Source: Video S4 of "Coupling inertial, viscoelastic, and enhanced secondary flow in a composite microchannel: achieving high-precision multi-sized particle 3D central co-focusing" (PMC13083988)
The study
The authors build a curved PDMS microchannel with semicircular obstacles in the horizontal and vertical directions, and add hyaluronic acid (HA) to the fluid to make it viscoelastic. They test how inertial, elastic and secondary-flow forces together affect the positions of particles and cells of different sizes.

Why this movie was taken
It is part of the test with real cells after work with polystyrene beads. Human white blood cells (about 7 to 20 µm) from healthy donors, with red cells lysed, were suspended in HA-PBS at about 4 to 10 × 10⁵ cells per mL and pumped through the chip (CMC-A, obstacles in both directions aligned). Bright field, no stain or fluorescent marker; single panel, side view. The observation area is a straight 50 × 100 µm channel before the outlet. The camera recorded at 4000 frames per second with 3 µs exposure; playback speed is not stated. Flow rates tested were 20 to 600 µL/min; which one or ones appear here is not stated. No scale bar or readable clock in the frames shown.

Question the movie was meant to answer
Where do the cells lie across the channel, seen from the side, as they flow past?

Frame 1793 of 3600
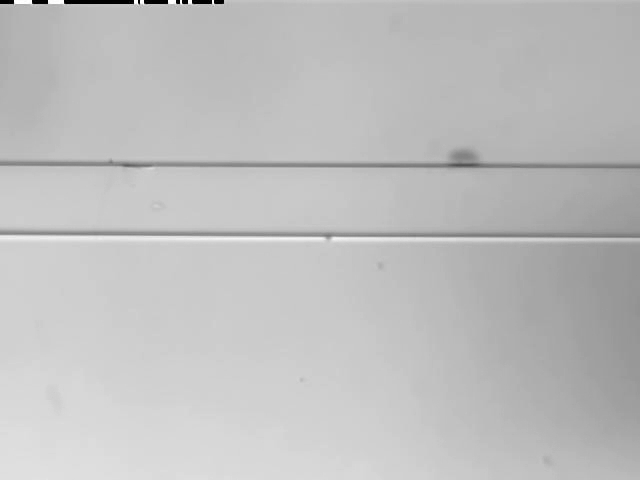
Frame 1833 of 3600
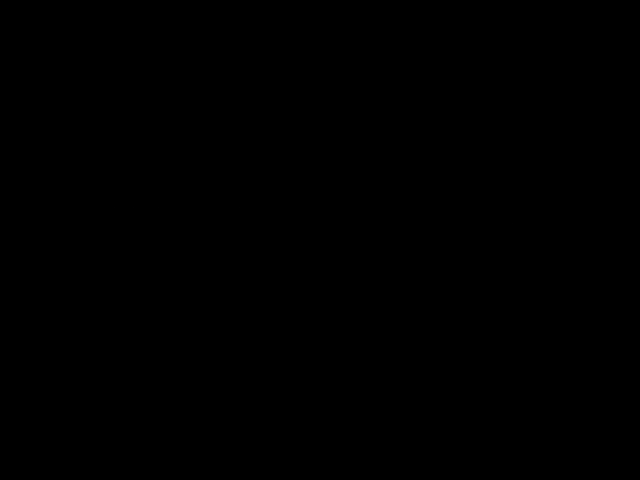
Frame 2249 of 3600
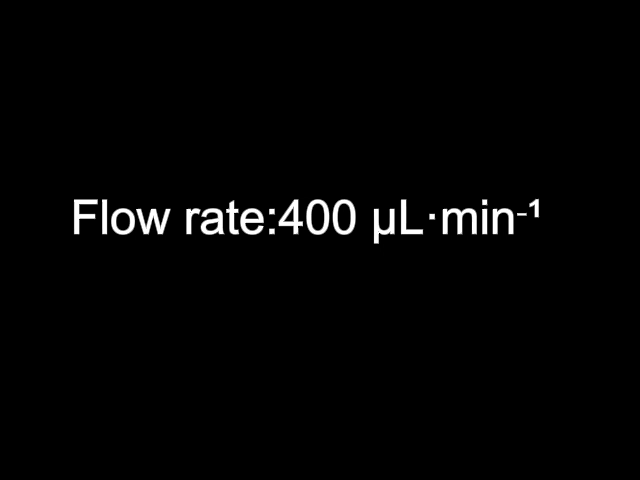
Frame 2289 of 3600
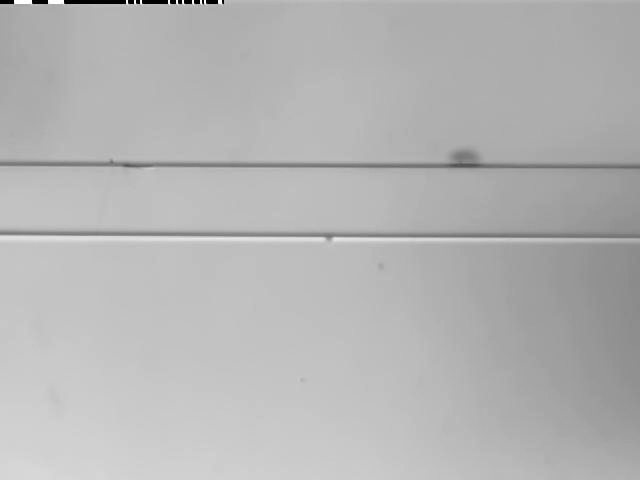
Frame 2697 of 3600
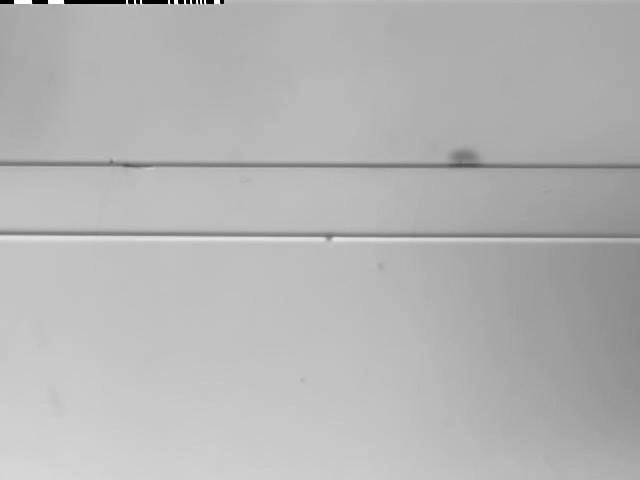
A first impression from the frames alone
The central band fails progressively, and the midline looks depleted at the highest rate. The notes count about eight in ten sightings within a tenth of the wall spacing of the midline up to 100 µL/min. This falls to two-thirds at 200, half at 300, a quarter at 400, a third at 500 and a sixth at 600. Simple loss of focusing would leave the centre randomly filled (about a fifth of uniformly spread cells). At 600 µL/min, half the sightings instead lie between a tenth and a sixth of the spacing from the midline. This could mean a switch to off-centre equilibria, from inertial lift or an elastic force weakened or reversed by shear thinning, rather than only mixing. The 600 µL/min count is about 24, so central depletion is not established.

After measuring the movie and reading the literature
Blood cells leave mid-channel at fast flow
White blood cells travel in a tight band at mid-height of the chip at slow flow (211 of 258 cells near the midline), but only 26 of 84 are there at the fastest flows, as the paper itself reports; the movie does not show that the middle becomes emptier than chance.

The suspected emptying of the midline at 600 µL/min is not shown, and the tests that could settle its cause (cells without hyaluronic acid, a plain channel, fluid rheology, more cells) cannot be run from these files.

White blood cells flow through a curved chip with obstacles in a fluid made elastic with hyaluronic acid. An elastic fluid pushes cells to the middle; inertia and swirling secondary flow can push them out. The loss of the central band is real. Within a tenth of the channel height of the midline lie 211 of 258 cells at 20-100 µL/min, 100 of 164 at 200-300 and 26 of 84 at 400-600. Each clip agrees with the first reader's hand counts, although the three fastest clips cannot be told apart.

At 600, 8 of 31 cells are central, which is what a flat spread gives (p=0.83). The excess just outside the band also occurs at 200 and 300, as the shoulder of a centred peak. Among the stronger detections at 600 only 2 of 15 are central, which leans toward depletion but is too few. Slow-flow cells blurred and inserted into the 600 frames were recovered equally at all heights. Faint cells are lost, however, and detections drop threefold above 300, so the step from 300 to 400 may partly be sampling.

What does stand out at 600 is one-sidedness: 22 of 31 cells lie in the lower half (p=0.03, uncorrected), in both halves of the clip and at every threshold. It is not significant at 500 (17 of 26) and absent at 400 (13 of 27). Beads in the side view shift the same way in their last two clips.

The fall in central share repeats in three of three other movies. Since rigid beads do it too, cell deformation is not required. A central dip I suspected in the beads did not survive testing.

The paper reports the main result: side-view focusing of white cells only to 200 µL/min, a falling efficiency curve, and shear thinning, inertia and secondary flow as causes. Its Fig. 5a even shows 15 µm beads massed toward the lower wall at 600. Off-centre streams in shear-thinning fluids are known, as is break-up of one stream into several in viscoelastic spirals. White cells in a plain channel stayed centred at 500 µL/min.

No band width I tried reproduces the paper's efficiency curve; its definition may be in the supplement, which was unavailable.

Verdict: loss of focusing confirmed and already published; central depletion unsupported; cause inferred, not tested.

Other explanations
(1) WBCs switch to two symmetric off-centre positions, centre emptier than uniform. For: paper reports dual streams for small beads; shear-thinning literature predicts it; printed 600 stack looks sparse at mid-height by eye; strongest cells at 600, 2 of 15 central. Against: 8/31 is the uniform value; 22/31 are on one side; no trough in 84 pooled cells. About 0.1.
(2) A broadened band shifted to one side at the top rates. For: 22/31 at 600, stable over clip halves and thresholds; bead side view shifts the same way in its last two clips; Fig. 5a shows 15 µm beads massed toward the lower wall at 600. Against: uncorrected p=0.03, not significant at 500, absent at 400. About 0.4; it is compatible with the best explanation.
(3) Blurred central cells selectively missed. Against: insertion test. About 0.05 as main cause.
(4) Clip or cell sampling changes above 300. For: detections 87 to 27 with similar scores (5.2, 5.15). Against: fall already present at 200-300 (p=3e-6). About 0.25 as a contributor.
(5) Elastic instability: untestable here, about 0.1.

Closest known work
Nearest: PMC13083988 (source, opened): same cells, chip, trend and proposed cause. Left over: a count-based test of midline depletion (negative) and a weak one-sided shift of WBCs at 600 that its Fig. 5a already shows for 15 µm beads.
PMC9781382 (passages opened): in shear-thinning viscoelastic flow at high Wi the elastic force reverses near the centre and, with shear-gradient lift, gives off-centre streams. Same mechanism as the first reader's; beads, 1-5 µL/min, no obstacles.
PMC8433399 (review, passages opened): one central position becomes two as inertia rises; shear thinning defocuses; also cites centreline focusing in HA at very high Re.
PMC8055915 (passages opened): one stream becomes several at the highest flow in a viscoelastic spiral; PEO, stream at the outer wall.
PMC6680956 (passages opened): WBCs in 0.2% HA stay centred at 500 µL/min in a straight 100 x 50 µm channel; lower-molecular-weight HA, no obstacles.
PMC11196675 (opened): only a reference-list hit; not used.

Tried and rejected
Score >1: dominated by compression noise, rejected. Depletion against uniform at 600: negative. Annulus excess: also at 200 and 300. Blur bias: insertion test negative (a check crashed, rerun). Symmetric dip in the bead side view, raised in my first draft: not held up by test, p=0.046 in one of eight clips. Repeat counting at 20 µL/min: x positions jump by hundreds of pixels between kept frames, so no cell is seen followed. Matching Fig. 8b with one band width: failed. Frame barcode printed, not decoded. Could not be run: no-HA or straight-channel WBC control, rheology, a larger 600 sample.

